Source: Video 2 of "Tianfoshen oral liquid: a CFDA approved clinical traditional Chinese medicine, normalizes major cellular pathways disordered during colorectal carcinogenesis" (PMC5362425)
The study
The authors test Tianfoshen oral liquid (TFS), a traditional Chinese medicine made from eight herbs, on human colorectal cancer cell lines and a colonic epithelial line (NCM460), following the cultures with an automated live-cell imager, and also on tumours grown in mice.

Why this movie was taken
The videos come in pairs, one culture without TFS and one with it, for each of five lines (DLD-1, HT-29, LS174T, NCM460, SW480). If this is Video 2, the cells are DLD-1 in 2.63 mg/ml TFS; no label in the frames confirms the line or the treatment. Single panel, phase contrast in grey, with no fluorescent marker. Cells were grown in a 96-well plate and scanned in an IncuCyte ZOOM (4× objective in the methods), one image per hour for 48 h. The printed clock runs from day 0, 0:00 to day 2, 0:00. Field 2.40 × 1.80 mm; scale bar 500 µm.

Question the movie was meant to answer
How do the area covered by the cells, their shape and their grouping behave over 48 h in this culture condition?

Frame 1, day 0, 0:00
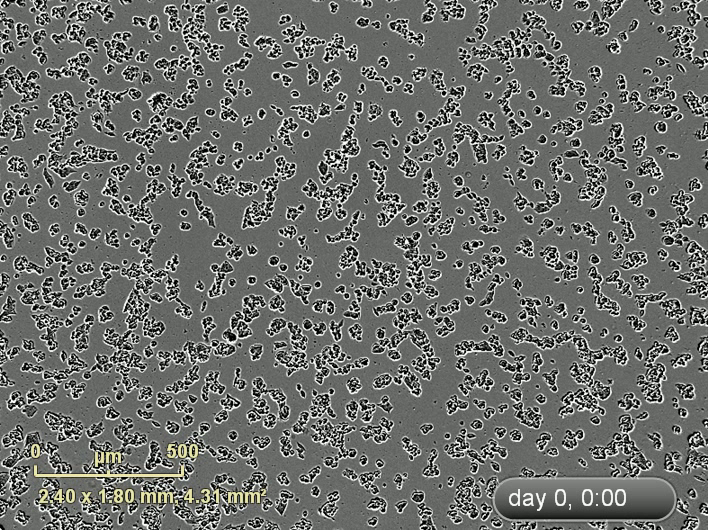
These are most likely human colorectal carcinoma cells, and probably LS174T without TFS, though nothing in the frame confirms either. The movies come in pairs in file order, and this file falls fifth; its knobbly, piled-up clusters resemble the start of the sixth movie, not the flatter islands of the first pair. Epithelial cancer cells of this kind normally grip the plastic through integrins, flatten as actin pushes their edges outward, and hold their neighbours through E-cadherin junctions; LS174T cells carry E-cadherin around their membranes in other work (PMC5370031). Division then enlarges the islands until they merge into a sheet. Covered area therefore combines cell number, spreading and survival, and the 48 h series asks which way that balance goes: growing, flattening islands would mean a healthy culture, while shrinkage, rounding or detachment would suggest weakened adhesion or death.

At the start, the population is sub-confluent and already grouped, with small knobbly clusters and short chains scattered among single cells and pairs, and roughly 55% of the surface still bare. Most cells are compact, and their strong phase halos suggest that they stand tall rather than lying flat. A minority have attached and begun to spread, since some clusters have angular edges and a few cells are drawn out into points. The rounding could reflect recent plating, incomplete dissociation into single cells, or this line's own habit of clumping; one time point cannot separate these. Little debris lies between the clusters, so widespread cell break-up is not evident yet.

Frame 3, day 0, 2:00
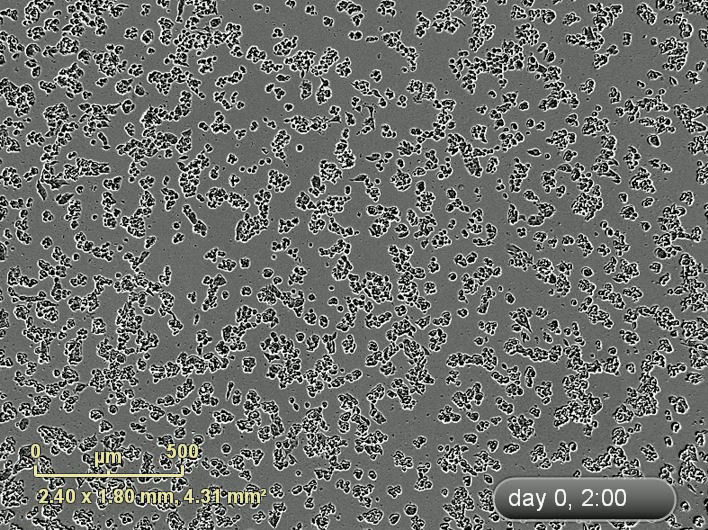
The cells are remodelling their grip on the plastic and on each other, and covered area edges up from about 45% to 48% in these two hours. Small isolated groups do not share in this gain; they keep their size or shrink slightly, so it lies in the larger clusters, and slightly wider phase halos may add to it. Most clusters keep their place relative to their neighbours, so although many cells still stand tall, they are probably already attached rather than resting loosely.

Individual cells move in opposite directions. A few flatten or extend: one small group in the upper-centre region spreads thin by 1:00 and has drawn out into narrow, branched processes by 2:00, probably through actin-driven protrusion followed by partial retraction. Elsewhere, a slender pair left of centre shortens into two plumper bodies, and a cluster with a straight, angular border pulls into a knobbly mass within the first hour. Actomyosin tension along cadherin-linked contacts could produce such compaction, but weakened adhesion to the plastic would look similar.

Widespread detachment or break-up is still not visible, and two hours is too short to judge proliferation or any treatment effect.

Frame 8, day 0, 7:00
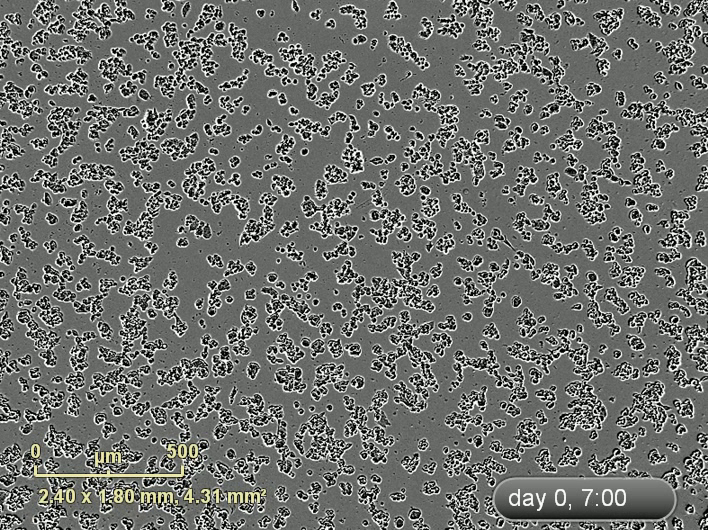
The cells are mostly drawing together rather than spreading into a sheet. Over these five hours many loose chains and angular groups become rounder, knobbly clumps separated by clear plastic; small isolated groups lose roughly a tenth of their area, and total covered area gains only about one percentage point, to 50%. A pointed, branched group right of centre pulls in its processes within the first hour and stays compact, and the branched group described earlier in the upper-centre region is also gone by 7:00. To the lower right, one loose cluster rounds up progressively, while a large island becomes more tightly packed.

Cadherin contacts reinforced by actomyosin tension would probably do this when cell–cell pull exceeds grip on the plastic; weakened integrin adhesion would shift the balance the same way. The cells still move: a few put out long, thin processes, such as the one right of centre at 7:00, so their cytoskeleton remains active. Tiny specks on the bare plastic become clearly more numerous, which could be shed membrane, cell fragments or precipitate. The retained clusters argue against mass death so far, but cannot show whether treatment causes the compaction.

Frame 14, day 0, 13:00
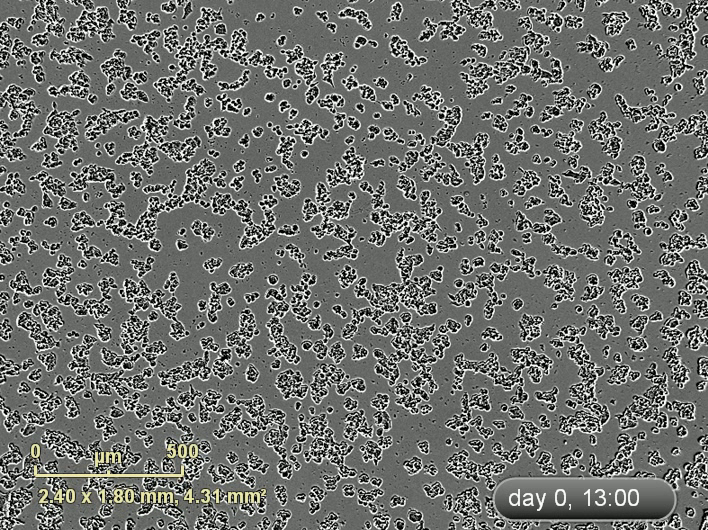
The cells are now joining clump to clump, so the population is becoming fewer, larger aggregates and branching strands while the covered area creeps up only from about 50% to 51%. Left of centre, neighbouring groups link into one long, arched strand around a bare patch. Near the middle, separate clumps close the gaps between them and become a continuous band by 13:00. Some joining is quick: a few loose cells below the arch gather into a tight clump within about an hour, whereas the larger bridges build over several hours.

Short-range crawling probably brings cells into contact, and cadherin junctions then hold them. Anchored strands under tension would stay elongated rather than round up, which suggests that many cells still grip the plastic. The long process right of centre has been withdrawn, and cells still do not flatten into a sheet. Isolated groups have stopped shrinking, so the earlier compaction has run its course. With area rising slightly and no mass loss, restrained spreading fits better than widespread killing, but treatment cannot be singled out as the cause.

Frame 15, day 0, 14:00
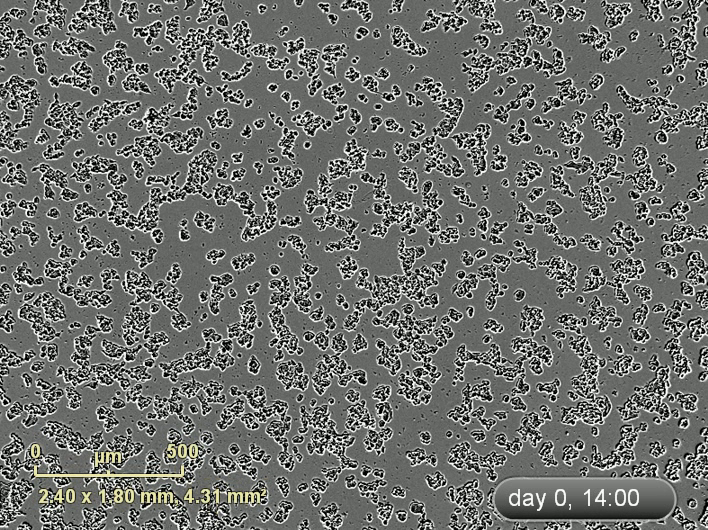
The cells keep consolidating locally, but their links prove changeable: some contacts tighten while others stretch or part. In the lower right, a small rounded group and the clump beside it close a narrow gap and become one mass within the hour. Nearby, a long vertical strand becomes more segmented, with a cleft between its lower masses, and a neighbouring horizontal strand opens a small hole. Cadherin-linked cells pulled by actomyosin probably gather into local centres of tension, thinning the links between them; ordinary cell shuffling could do the same.

Joining is therefore less one-way than the last note implied. The curved, thin cells along one aggregate's rim persist, so some cells still hold an extended shape. Covered area shows no clear change and no wave of detachment appears, so one hour adds little about growth or treatment.

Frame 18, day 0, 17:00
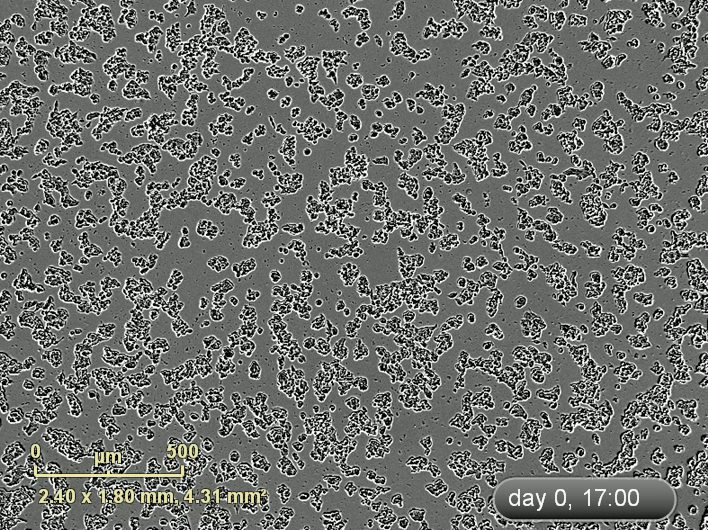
The cells keep exchanging partners, and some clump edges become more angular, so the aggregates remain active without becoming a sheet. In the lower-left region, a nearly continuous horizontal band separates into several clumps by 17:00. Just above it, a compact group lengthens toward its neighbour and joins it in a sloping strand, with the gap closing mainly in the last hour. Breaking and bridging side by side fit cadherin-linked cells pulling on one another while crawling, and support the earlier view that joining is reversible.

At the far left, a dense rounded mass loosens into smaller groups with pointed margins; a few clumps elsewhere, including one in the upper-centre region, also gain tapered corners. Actin-driven protrusion probably produces these, though stretching as cells pull apart could do the same. It tempers the earlier emphasis on compaction. Covered area gains about two percentage points in these three hours, to 54%, faster than in the preceding hours, so spreading, division or both now outweigh compaction. No wave of detachment appears; treatment effects remain unresolved.

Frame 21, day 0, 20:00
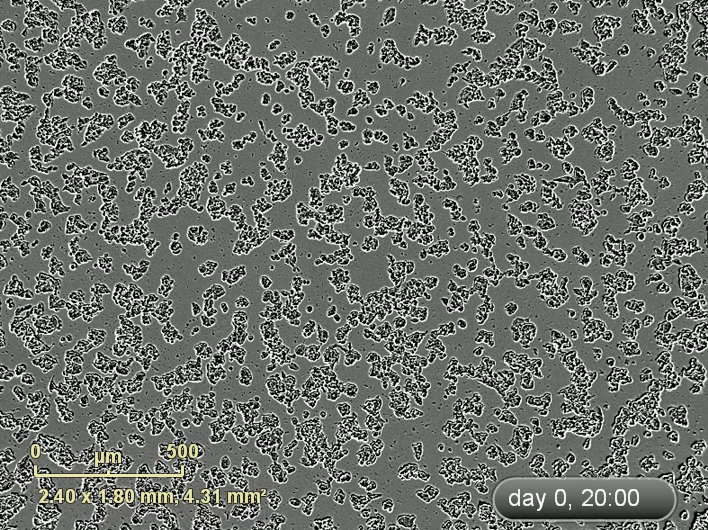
The cells are still trading contacts locally, while their covered area climbs by a further one to two percentage points without forming a sheet. In the lower-left region, the large group at the far left opens from a dense mass into an arch with a cleft beneath it. A second, longer sloping strand to the right of the one noted earlier draws into a blunter block and parts from cells at its right end. To the upper right of that strand, loose neighbours line up into a vertical chain, while right of centre, scattered cells form a thin bridge to a larger clump, most clearly by 19:00–20:00. The whole field shifts together in the last hour, so that common displacement is stage drift, not collective migration.

Actomyosin pull through cadherin contacts, working against anchored ends, probably opens the clefts, while short-range crawling makes the new chains. Tapered edges persist, so some cells still grip and protrude. The area gain is small but steady, and isolated groups that have not merged also enlarge, so the cells themselves are spreading, multiplying or both; restrained spreading still describes their shape.

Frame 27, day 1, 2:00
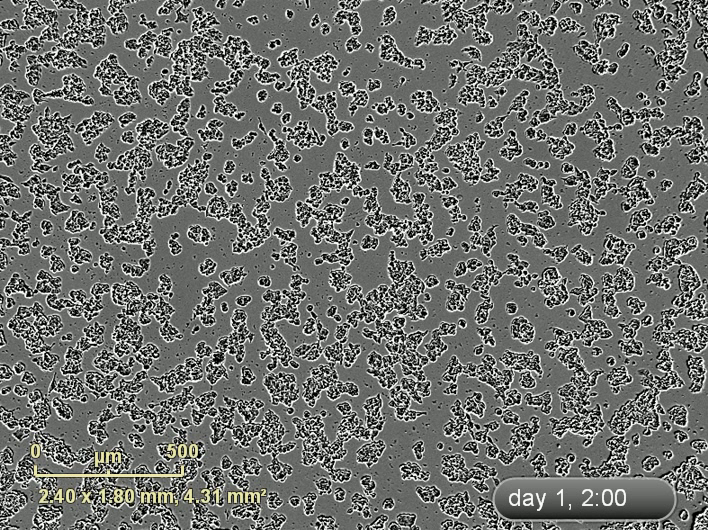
The cells are linking into broader aggregates and gaining ground, while weaker connections still fail. In the upper-right region, two separate clumps join the end of the large strand, and in the lower right a slanting strand thickens into a wedge-shaped island. Upper-left of centre, a clump gains a tapered tip and meets its neighbour. Protruding cells probably make first contact, after which cadherin junctions and actomyosin tension draw the groups together.

The thin bridge right of centre did not last: its cells stay clustered on one side but have parted from the larger clump by the end, consistent with a narrow link giving way under tension. Below it, an irregular clump becomes nearly round and stays so, the opposite outcome to spreading.

Covered area rises from about 55% to 59% over these six hours. Merging alone cannot explain this, because small groups that stay separate also enlarge by roughly 13%; division probably contributes alongside spreading, though neither is resolved singly. With no widespread detachment, 26 h of persistent remodelling favours living, strongly cohesive cells over mass killing.

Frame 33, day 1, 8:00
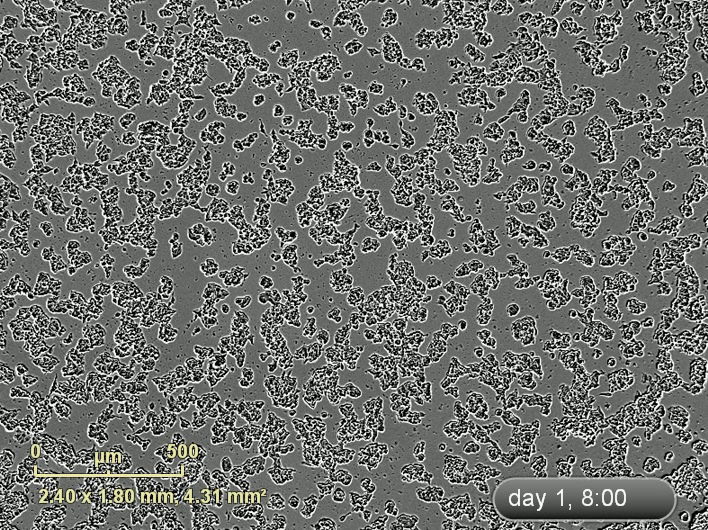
The cells keep rearranging locally while the network as a whole expands, covered area rising from about 59% to 62%. In the upper-right region, small groups below a compact clump join into a hooked strand by about 5:00, which then persists. To its left, a clump tied to its neighbour by a hair-thin process strengthens that link into a plumper, tapered strand, while nearer the upper centre an elongated group shortens into a plumper mass. Protrusion and crawling probably make the new contacts, with cadherin-linked actomyosin tension compacting groups whose ends hold less firmly.

Some cells still grip the plastic: one at the far lower left keeps a thin, pointed process throughout, and an upper-centre cell group now carries a long one. These make a general failure of adhesion unlikely, yet the islands still do not flatten into a sheet. A dark body on the lower-left strand keeps its place through every scan; it could be a dead or rounded cell lodged on its neighbours, and no detachment spreads from it. Steady gain without visible loss points to net growth, probably division as well as spreading.

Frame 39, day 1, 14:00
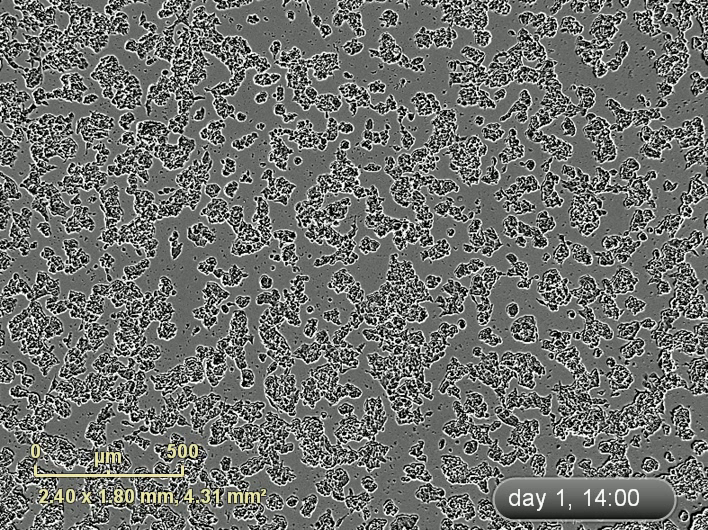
The cells are fusing neighbouring clumps into broader, more continuous islands, while narrow links still shorten or break. In the lower-centre region, the large lobed island closes many of its internal gaps and becomes a solid, roughly triangular mass, and the clumps below and to its left join up. Crawling and local spreading could fill these gaps, with cadherin contacts then holding the cells together. Some division probably contributes, but no individual division can be resolved at this scale.

Left of the large island, a vertical strand lengthens downward and gains a narrow neck to a small rounded group, mostly from about 11:00 onward. In the upper-right region, the hooked strand draws up against the compact clump above it, while the tapered strand to its left shortens and parts from its neighbour. These opposite outcomes support a continuing contest between cell–cell tension and grip on the plastic. Covered area rises from about 62% to 66%, some 0.7 percentage points an hour and among the fastest sustained gains so far, and the number of separate groups roughly halves. With no wave of detachment, most cells probably remain viable and the population is growing.

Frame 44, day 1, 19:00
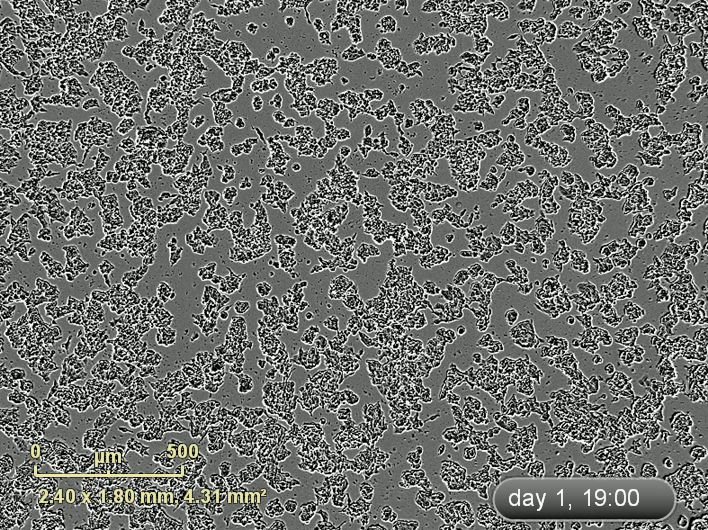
The cells are filling gaps within and between islands, so the network becomes more continuous, though still short of a flat sheet. Near the middle, the ring-like group closes much of its inner bare patch, and in the lower-left region neighbouring clumps merge into broader bands. In the upper-right region, the hooked strand and the clump above it become one mass. Crawling and local spreading probably close these spaces, with cadherin contacts holding the joined cells; some division may add to this but cannot be resolved.

The narrow neck below the vertical strand seems to fail: its small rounded group looks separate by 19:00, while the strand draws into a shorter, thicker body, as expected if tension outpulls a weak link. A few cells elsewhere extend thin, pointed processes, so grip and protrusion persist.

Covered area rises again, from about 66% to 69%. With no wave of detachment at 43 h, most cells probably remain viable and net growth continues; whether it is slower than normal for this line cannot be judged from this culture alone.

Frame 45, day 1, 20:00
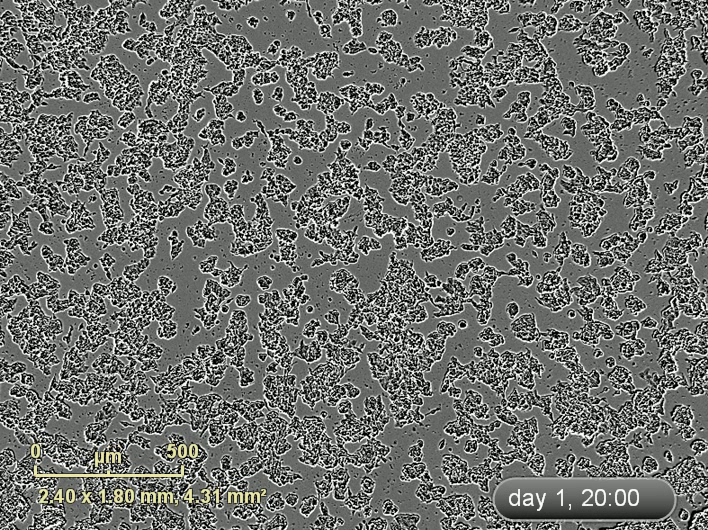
The cells mostly hold their arrangement over this hour, but one weak link re-forms. In the lower-left region, the vertical strand pushes its lower end back down to the small rounded group that had parted from it, and the two now meet or nearly meet. The last note's failed neck was therefore not a permanent separation. Protrusion and crawling from an end that still grips the plastic could close this short gap, with cadherin contacts then renewed, although the join is too fine to confirm at this scale.

Just above, a small group keeps its sharp, branching processes, another sign of active actin and adhesion. Most neighbouring clumps keep their outlines, and the field-wide shift is stage drift rather than migration. Covered area shows no clear change and no wave of detachment appears, so this hour adds nothing decisive about growth or treatment.

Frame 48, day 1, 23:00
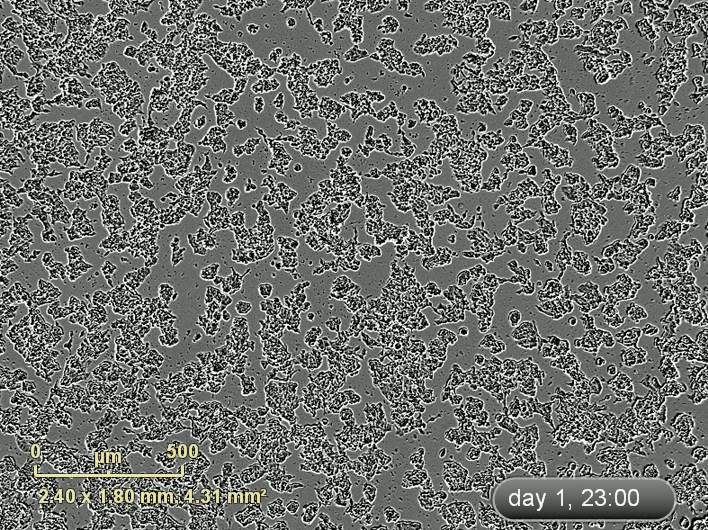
The cells largely hold the network they have built, with only slow adjustment at its edges. In the lower-left region, the vertical strand and the small rounded group beneath it stay touching or nearly so, so the renewed link noted at 20:00 has outlasted the hour in which it formed. Just above, the spiky group keeps slender processes through every hourly scan, and they end up drawn out toward the open plastic. Holding a process for hours needs a firm adhesion at its tip and a working cytoskeleton, so these cells are probably alive and gripping. The larger islands around them keep their main outlines, as expected if cadherin-linked cell–cell tension and integrin grip are now nearly balanced.

Bare channels remain between islands, and covered area creeps from about 69% to 70%, some 0.2 percentage points an hour, roughly a third of the pace earlier on day 1. There is still no wave of detachment at 47 h, so expansion has slowed rather than reversed. Crowding, slower division, compaction or modest loss could each contribute, and the movie does not separate them.

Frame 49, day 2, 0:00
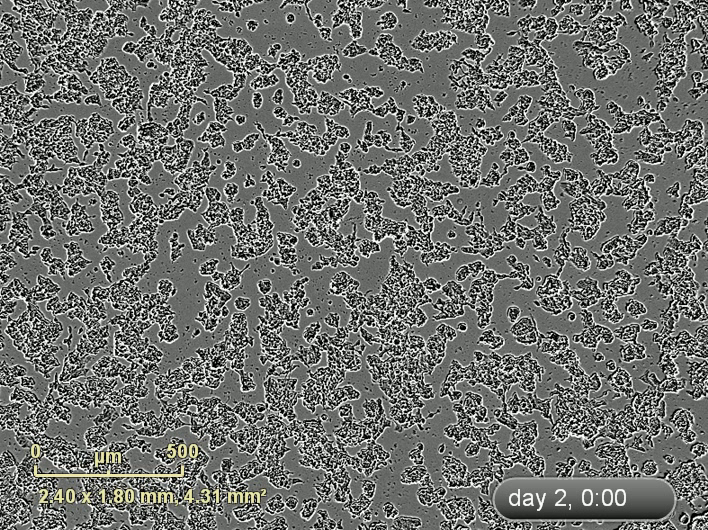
The cells end the 48 h as a living-looking network still short of confluence, with only small adjustments in the last hour. In the lower-left region, the vertical strand still reaches the small rounded group through a slim neck, and the spiky group keeps its slender processes toward open plastic. Below them, a small gap beside a broad island, already open an hour earlier, stays crossed by a fine strand, probably cells held by cadherin contacts and stretched as their neighbours pull apart.

Over the whole series, the cells went from scattered knobbly clusters to fewer, broader islands through repeated joining and parting, while covered area rose from about 45% to 70% of the field and bare channels persisted. The gain was slight until about 13 h, steady through most of day 1 and slow again in the last five hours. Sustained expansion and remodelling without a wave of detachment argue against mass killing. Net growth by a strongly cohesive, weakly spreading line fits best, with division probably adding to spreading. Direct measures of division and death would be needed to separate these.

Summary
Epithelial cancer cells cover plastic by gripping it, protruding, dividing and holding their neighbours. Here they did so as cohesive islands rather than a flat sheet. At 0:00 they were small, knobbly clusters, chains and single cells, with roughly 55% of the surface bare. Through 7:00 many groups compacted, small isolated ones losing about a tenth of their area between 2:00 and 7:00, probably because actomyosin pull through cadherin contacts exceeded their grip. By 13:00 clumps had joined into strands and bands, including an arch left of centre. From 14:00 links repeatedly formed and broke, while islands broadened by day 1, 2:00 and filled internal gaps by day 1, 14:00–19:00. At day 2, 0:00 large, densely packed islands formed a branching network with bare channels.

Covered area rose from about 45% to 70% of the field. It gained three to four percentage points in the first 3 h, under three more by 13 h, then climbed 0.5–0.7 points an hour until about day 1, 18:00 before slowing. Groups that had not merged also enlarged, by about a fifth between 13:00 and 20:00, so merging alone does not explain the rise. Division probably contributed, alongside spreading, though no single division was resolved. No wave of detachment appeared.

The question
The movie answers the descriptive question. Covered area increases about 1.5-fold. Shape changes from compact, rounded groups toward broader islands with more angular or pointed edges, although few cells lie flat. Grouping progresses from well over a hundred scattered groups to about a dozen plus one dominant connected network, without confluence. Net growth is therefore likely, and mass killing unlikely.

The culture is most likely the untreated LS174T well (Video 5), not DLD-1 in TFS. The companion movies pair up in file order, and this file falls fifth. The first pair shows flatter islands that spread to near confluence in one well and contract in the other; the second shows smoother, cobbled colonies. The sixth movie starts with knobbly clusters like these, but its covered area stays near 39% over the first day while here it rises from 45% to 58%. That contrast fits TFS restraining this line, yet it rests on one field per condition and no frame carries a label. Division and death are not measured.

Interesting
First, islands enlarge while staying finely textured and packed. This could mean cell number rises while cohesion limits flattening; LS174T cells carry membranous E-cadherin in other work (PMC5370031). I am moderately confident; a nuclear label with EdU would separate division from spreading, and blocking E-cadherin would test cohesion.

Second, slender processes seem more conspicuous late, as in the lower-left spiky group, which held them for hours. They could be exploratory protrusions, or retraction fibres left as neighbours pull away. The persistence is clear, the increase less so. Higher magnification with actin and paxillin markers would distinguish these, and myosin inhibition would test tension.

Third, small specks crowd the bare plastic: their density about doubles by 13:00 and nearly quadruples by the end. They could be fragments of dying cells, shed membrane or precipitate from the medium. Specks also accumulate in a companion culture that grows well, so they do not by themselves indicate killing. A caspase-3/7 reporter with a membrane-impermeant dye, plus cell-free wells containing the same medium, would tell them apart.

